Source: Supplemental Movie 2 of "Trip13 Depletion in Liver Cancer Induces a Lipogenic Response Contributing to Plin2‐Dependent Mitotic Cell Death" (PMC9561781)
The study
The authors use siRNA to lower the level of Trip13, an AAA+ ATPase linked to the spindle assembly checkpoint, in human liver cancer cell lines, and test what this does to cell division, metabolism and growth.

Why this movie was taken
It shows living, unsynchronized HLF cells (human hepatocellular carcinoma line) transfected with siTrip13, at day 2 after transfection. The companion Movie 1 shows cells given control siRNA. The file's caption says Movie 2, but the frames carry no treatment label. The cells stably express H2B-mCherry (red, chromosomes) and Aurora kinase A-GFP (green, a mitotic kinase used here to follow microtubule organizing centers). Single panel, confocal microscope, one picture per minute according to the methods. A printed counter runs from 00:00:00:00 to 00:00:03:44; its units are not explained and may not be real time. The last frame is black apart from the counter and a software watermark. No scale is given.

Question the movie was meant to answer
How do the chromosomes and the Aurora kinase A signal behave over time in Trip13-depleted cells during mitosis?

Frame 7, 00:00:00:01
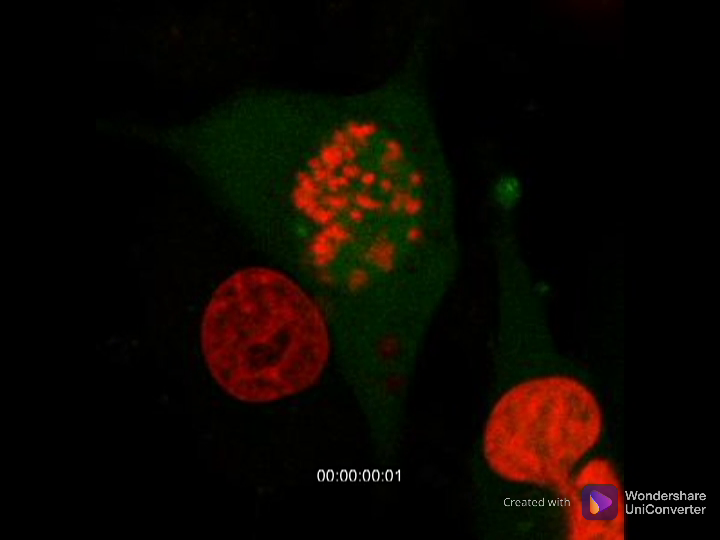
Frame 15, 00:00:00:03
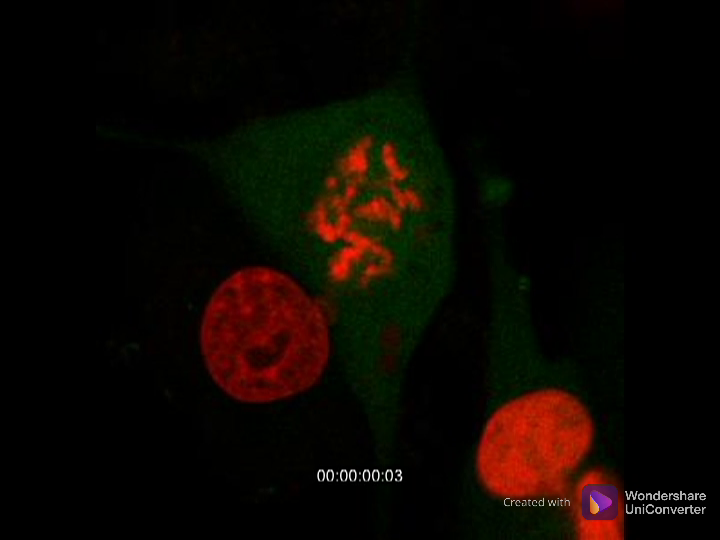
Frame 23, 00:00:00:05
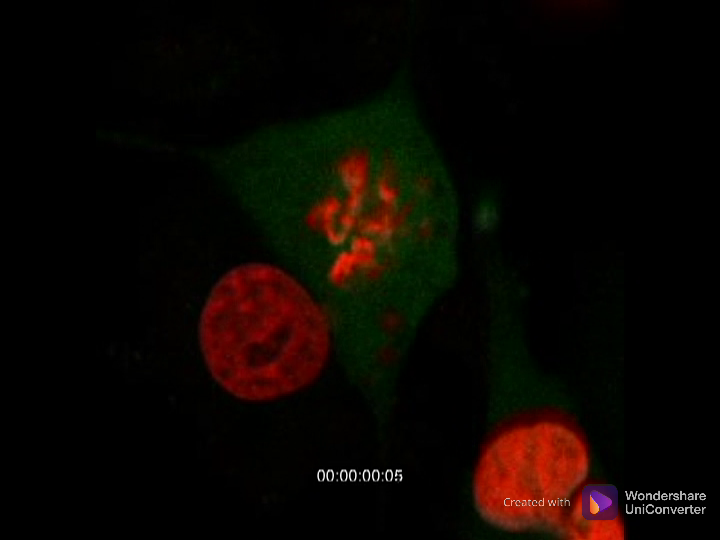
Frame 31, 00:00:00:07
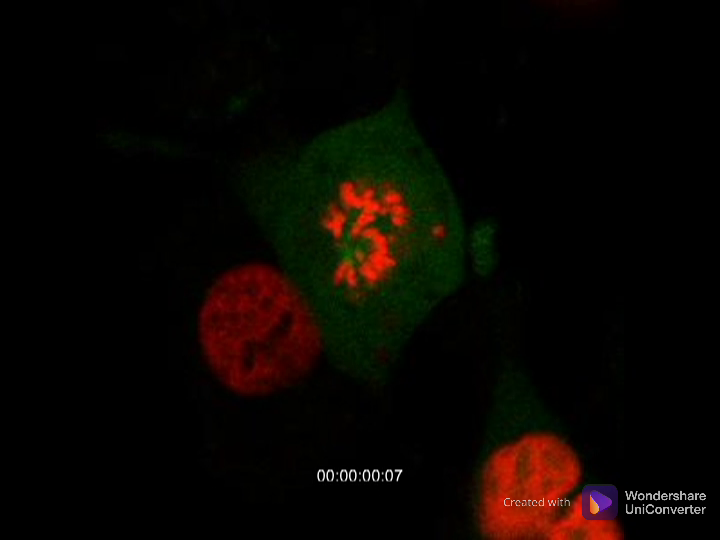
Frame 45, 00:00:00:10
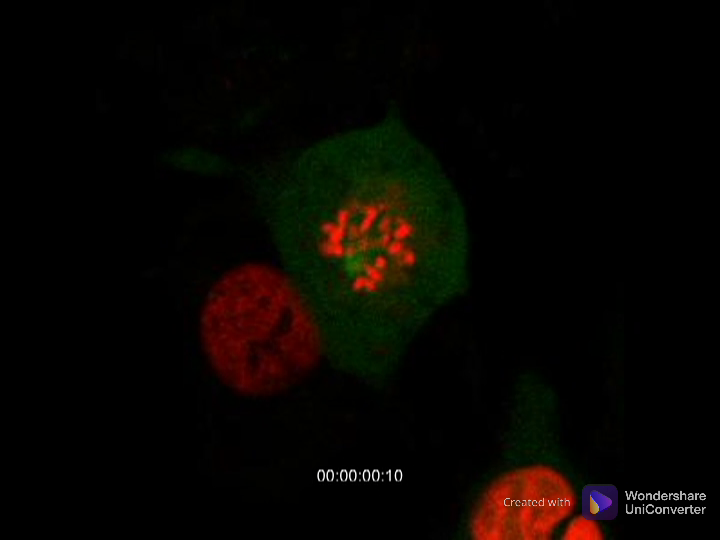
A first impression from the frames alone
Prolonged prometaphase with no metaphase plate, where long Trip13 loss would predict weak checkpoint and early exit. Seen: from envelope breakdown to death (about 200 counter steps) the H2B-mCherry chromosomes never form a plate, and no anaphase, furrow or re-formed nucleus appears; diffuse Aurora A shows no exit-like loss. Established: in other human cells, long Trip13 loss traps Mad2 in its closed form and weakens the checkpoint, while acute loss delays anaphase (PMC6195577). Inference: the cell behaves as if its checkpoint still works and its attachments are faulty. This suggests partial depletion, retained open Mad2, or an alignment defect separate from Mad2 recycling. It is one cell, and the treatment is known only from the caption.

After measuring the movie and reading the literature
Cell without Trip13 stalls in mitosis and dies
One liver cancer cell, labelled as lacking Trip13, enters division, never lines up its chromosomes and dies about 206 counter steps (probably minutes) later, an outcome the source paper already reports.

One cell carries this finding. The treatment is known only from the caption, and no test of the checkpoint itself can be run on it.

Seen. In the siTrip13 movie, 1 of 1 mitotic cell loses its nuclear envelope at about frames 7-15, keeps separate condensed chromosomes until frame 895, and then collapses into chromatin balls and blebs. That is about 206 counter steps; picture spacing and Methods make minutes likely. No plate forms: the chromosome mass has a median short-axis SD of 24.5 px against 9.6 px for the control plate, and the 4 of 221 narrow readings have little detected chromatin. The early rosettes could be an end-on plate, but at counts 75-110 two poles lie in the picture, 35% of chromosome area is behind them and only 14% is mid-spindle; the control has 0% and 69%. The one control cell aligns, separates and divides by count 41.

Against. The cell does show two chromosome groups at counts 60-105, and a dip test cannot tell these from control anaphase. They surround the poles, mix again and no furrow follows, so I still read prometaphase. Aurora A intensity cannot show absence of exit, because green steps up at counts 74-77.

Untested. Checkpoint activity and the cause of misalignment are inferred. An adequate checkpoint held on by misaligned chromosomes is the best reading. The paper's double knockdowns strengthen it: removing Plin2, AGPAT2, ACC or the insulin receptor largely relieves the arrest although Trip13 stays low, so failed checkpoint silencing alone is not enough. The proposed conflict with long TRIP13 loss is soft, since knockdown is incomplete in most blots and new open Mad2 can restore a delay. Normal alignment in degron cells leaves cell type or off-target effects open.

My earlier doubt about the paper's organizing-center account is withdrawn as evidence. Focus tracks number 17-42 at usable thresholds, bracketing the paper's ~30, but the control has a higher rate and the count depends on threshold. The movie does not decide.

The paper already reports the missing plate, longer mitosis, aberrant prometaphase and death, and mentions the dual-role literature. The nearest outside paper, PMC6195577, reports faster exit and normal alignment after long loss. The result is real, published and of low novelty.

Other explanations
1. Checkpoint-silencing failure after alignment. For: the paper calls the arrest in line with this role. Against: this cell never aligns; double-knockdown rescue with Trip13 still low. ~7% as sole cause.
2. Paper's mechanism (lipid droplets act as extra organizing centers) as cause of misalignment; compatible with the best explanation. For: double-knockdown rescue; gamma-tubulin on droplets; and in this movie 17-42 Aurora A tracks lasting >=3 pictures over 204 counts (thresholds 0.5-0.35), which brackets the paper's ~30. Against: 237 at threshold 0.25, so the count is threshold-led; the control gives a higher rate (2.6-3.5 per 10 counts against 0.8-2.1), so the tracks are not specific. Clear foci at one time are few (mean 0.8-1.9 after counter 10, max 4). No lipid marker; one optical plane; this movie neither confirms nor refutes it. ~45% as contributor.
3. siRNA off-target or transfection effect on spindle or kinetochore. For: opposite outcome in DLD-1 degron cells. Against: two shRNAs slow HLF growth, but no mitotic timing with them or siRNA-resistant rescue was found. ~15%.
4. Phototoxicity or an odd cell. For: n=1, long imaging, control imaged only 41 counts; red debris nearby. Against: fixed-cell mitotic index and aberrations agree. ~10%.
5. Abortive anaphase without a plate. For: two masses at counter 60-105. Against: groups sit around poles, remix, no furrow. ~5%.
6. End-on plate or focus artefact as the whole explanation: <3%.

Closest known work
PMC9561781 (opened; source, nearest): same cells, siRNA, missing plate, arrest and death. It already puts an alignment and spindle defect upstream of the arrest. Left as new: only the description of chromosomes around and behind two poles in one cell, and the unrun checkpoint-release test.
PMC6195577 (opened): TRIP13 degron in DLD-1. Loss >=24 h: faster metaphase-anaphase (~20 to 11 min), NEBD-metaphase unchanged; loss within 3 h: delay to 64 min; new open Mad2 restores delay. Same protein, opposite long-term outcome, no alignment defect.
PMC6450912 (opened): TRIP13 knockout promotes slippage in spindle poisons; new O-MAD2 supports an unperturbed cycle. No plate-less arrest seen in passages read.
PMC5717197, PMC4439613 (abstracts only): Mad2 conversion mechanism. PMC6296061, PMC9066198 (abstracts only): TRIP13 silencing in liver cancer, no mitotic imaging in abstract.

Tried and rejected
Focus detector at 1.7x cytoplasm: counted up to 64 noise peaks. Difference-of-Gaussians focus counts: more foci in the control than in the main cell. Focus-birth tracking: 17, 42 or 237 tracks by threshold, higher rate in control at the two stricter thresholds, so not usable for or against extra centers. Two-mass dip test: positive in control anaphase, but also in much of the main cell, so not specific for anaphase. Aurora A total as exit marker: step at counter 74-77. Number of red objects as chromatid separation: changes with exposure and focus. Apparent thin plates at counter 150, 166-167, 199: low-area pictures.

